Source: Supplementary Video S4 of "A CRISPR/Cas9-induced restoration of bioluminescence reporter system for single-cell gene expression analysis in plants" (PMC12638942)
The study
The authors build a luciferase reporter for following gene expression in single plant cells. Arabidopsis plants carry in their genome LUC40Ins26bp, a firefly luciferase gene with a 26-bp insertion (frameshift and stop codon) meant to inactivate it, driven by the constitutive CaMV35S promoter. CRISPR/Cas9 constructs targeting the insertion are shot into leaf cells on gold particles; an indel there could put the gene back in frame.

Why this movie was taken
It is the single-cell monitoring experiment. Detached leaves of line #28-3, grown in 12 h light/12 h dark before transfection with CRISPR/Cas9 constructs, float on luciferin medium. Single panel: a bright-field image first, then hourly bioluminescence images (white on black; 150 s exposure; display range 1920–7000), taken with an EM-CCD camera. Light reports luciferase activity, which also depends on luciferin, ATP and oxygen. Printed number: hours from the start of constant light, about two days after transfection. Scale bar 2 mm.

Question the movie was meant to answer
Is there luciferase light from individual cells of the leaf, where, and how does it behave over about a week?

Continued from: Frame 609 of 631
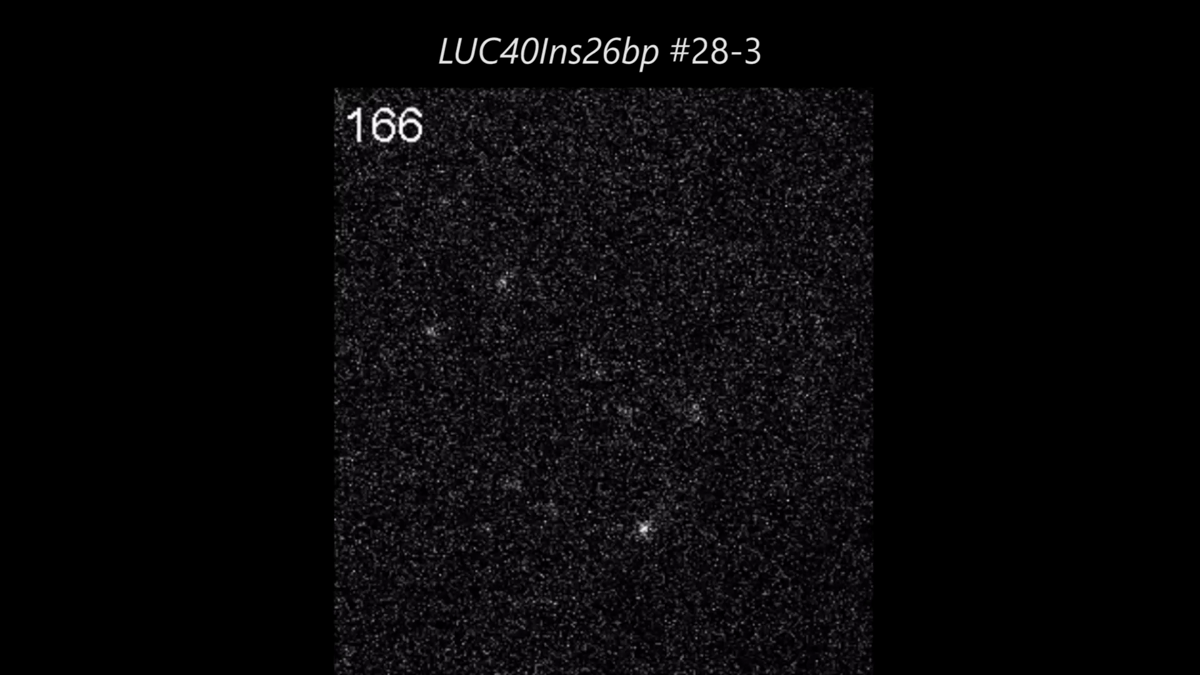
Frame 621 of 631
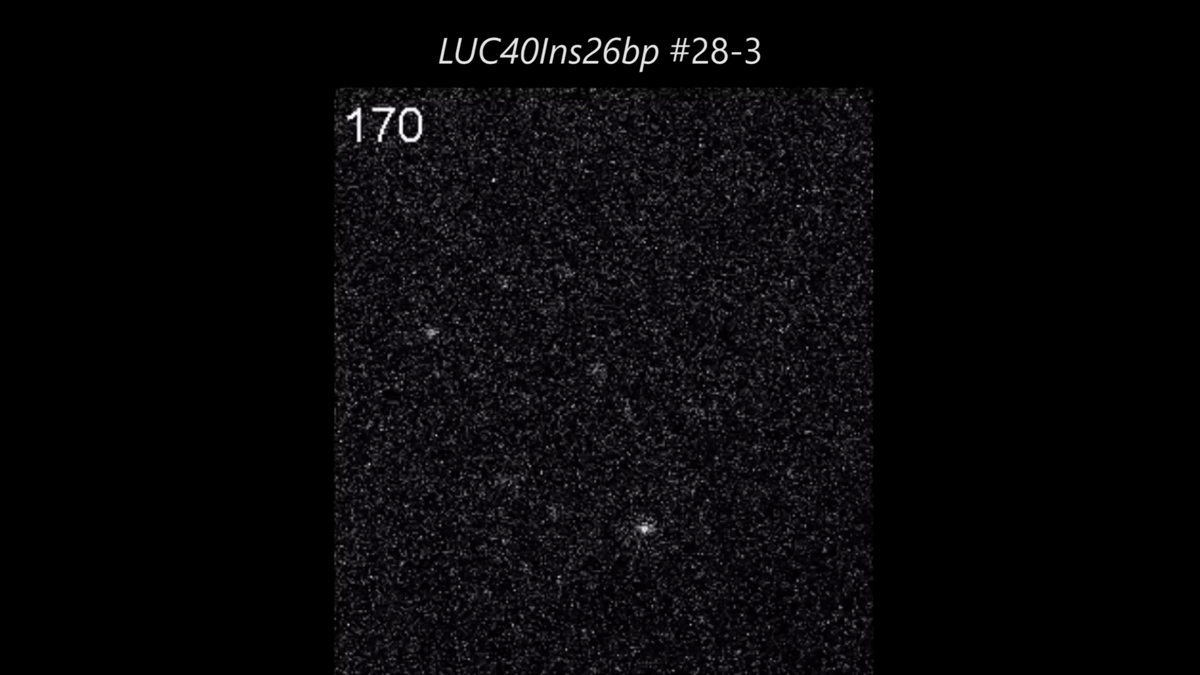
The cell between the centre and the edge is losing luciferase output again, ending or interrupting its long recovery. It holds from 166 to 168 h, then is faint at 169 and 170 h. Loss of active enzyme outpacing synthesis, or a fall in ATP, could explain the drop, but two weak images do not tell us whether it will last. The edge cell dips at 167 and 169 h yet is clear at 168 and 170 h, so it shows no trend and still has luciferin and oxygen.

The cell beyond the centre weakens from 167 h and is in the noise by 169 to 170 h, so its reappearance did not persist. The central cell nearer the edge cell remains faintly detectable.

The lower cell farthest from the edge cell still dominates, about 47 h into its high phase, so it probably keeps replacing enzyme. A weak spot below the group at 168 and 169 h may again be the dim edited cell. The rest of the leaf shows no detectable glow.

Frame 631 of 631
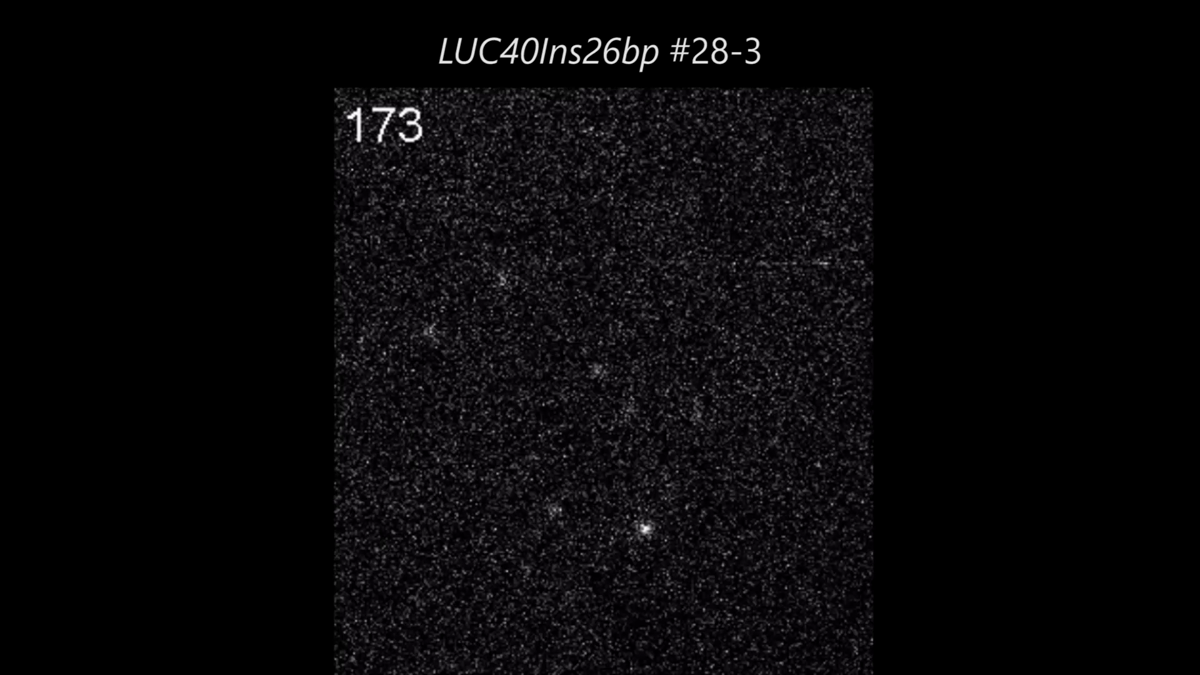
The cells with restored luciferase are still active at the end of the week, and none of these three hours brings a lasting change of state. The cell between the centre and the edge brightens at 171 h and stays detectable to 173 h, so its fading at 169 to 170 h was a brief dip or noise, not the end of its recovery. The central cell nearer the edge cell and the edge cell persist. The weak lower neighbour of the dominant cell is clearest at 173 h, while the other central cell and the cell beyond the centre give only hints of light.

The dominant lower cell, about 50 h into its high phase, must still have luciferin, ATP and oxygen, and probably replaces its enzyme as it decays.

Over the week, light came from about ten spots that kept their arrangement in an otherwise dark leaf, drifting apart as the blade spread. This fits rare, lasting repairs of the frame, though only sequencing could confirm the indels. Most were lit early, but three lower ones started from darkness during the recording, at about −6, 45 to 48 and 68 h, while the first faint edge source went dark for good. Each cell's output rose and fell largely on its own, and no shared circadian rhythm is evident.

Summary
Every cell of this detached leaf carries a 35S-driven luciferase gene that the insertion should silence. Bombarded cells that cut the insertion and repair it into frame should make enzyme and emit light with luciferin, ATP and oxygen. By −12 h, about 1.5 days after bombardment, a few isolated spots already shone in an otherwise dark blade. Others started later from a dark baseline: the lower cell farthest from the edge cell at about −6 h, a third lower cell at 45 to 48 h and a dim one below the group at 68 h. One early faint source near the blade edge was lost by −5 h, and the outer member of the close pair faded almost to the noise by 17 h. Each cell followed its own course. The central cell nearer the edge cell climbed to 69 h, was lost during 140 to 152 h and was clear again at 158 h. The cell beyond the centre was strong at 11 to 13 h and peaked again near 95 and 141 h. The lower cell farthest from the edge cell was strong at 53 to 60 h and 84 to 95 h, dipped near 119 h, then dominated from 123 to 173 h. Repeated recoveries suggest surviving cells whose enzyme synthesis, turnover or ATP shifts. Opposite trends argue against leaf-wide luciferin shortage.

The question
Largely yes. Localised luciferase light is clear: about ten recurring spots lie within the blade, and most lasted to the end of the week. They rose, fell and recovered individually, and no common daily rhythm emerges, although many signals sat near the noise and most cells shared a shallow dip near 112 to 123 h. Single-cell origin is likely but not proved: each spot is about 0.1 mm wide at half brightness, no wider than a large pavement cell, yet could hide a small cluster. This movie has no unedited control. In companion movies of the same line at one display range, leaves given the targeting constructs showed some 20 or more bright spots, those given a nonsense guide two or three, and those given guide or Cas9 alone none. All these leaves also gave a faint diffuse glow that the wider display range here would hide. Most spots therefore probably report editing, but an occasional one may not, and only sequencing would confirm an indel.

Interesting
First, the leaf probably kept growing. The edge cell and the next lower cell, about 2.4 mm apart at −2 h, are about 2.8 mm apart at 168 h, and other pairs spread by 12 to 36 per cent, most strongly around the cell beyond the centre. I am moderately confident in growth, though flattening could contribute. Hourly bright-field imaging and cell-outline measurements would test it.

Second, the late starters suggest that repair, or enough expression to be seen, can come four or five days after bombardment. In a companion movie, spots from transiently transfected 35S luciferase mostly vanished within about five days while edited spots stayed numerous, as expected if the repaired gene sits in the chromosome. Late repair or late expression is a guess; sampling cells for sequencing before and after they light up would decide.

Third, long dark spells followed by recovery suggest changing expression or energy supply within living cells. In duckweed, rhythms of 35S-driven luciferase arise mainly from the efficiency of the light reaction rather than from enzyme amount (PMC12235419), so ATP or other reaction conditions deserve attention here. I am fairly sure of the recoveries, less so of the cause. Photon counts against background, an ATP sensor and a second luciferase of different stability in the same cell could tell.

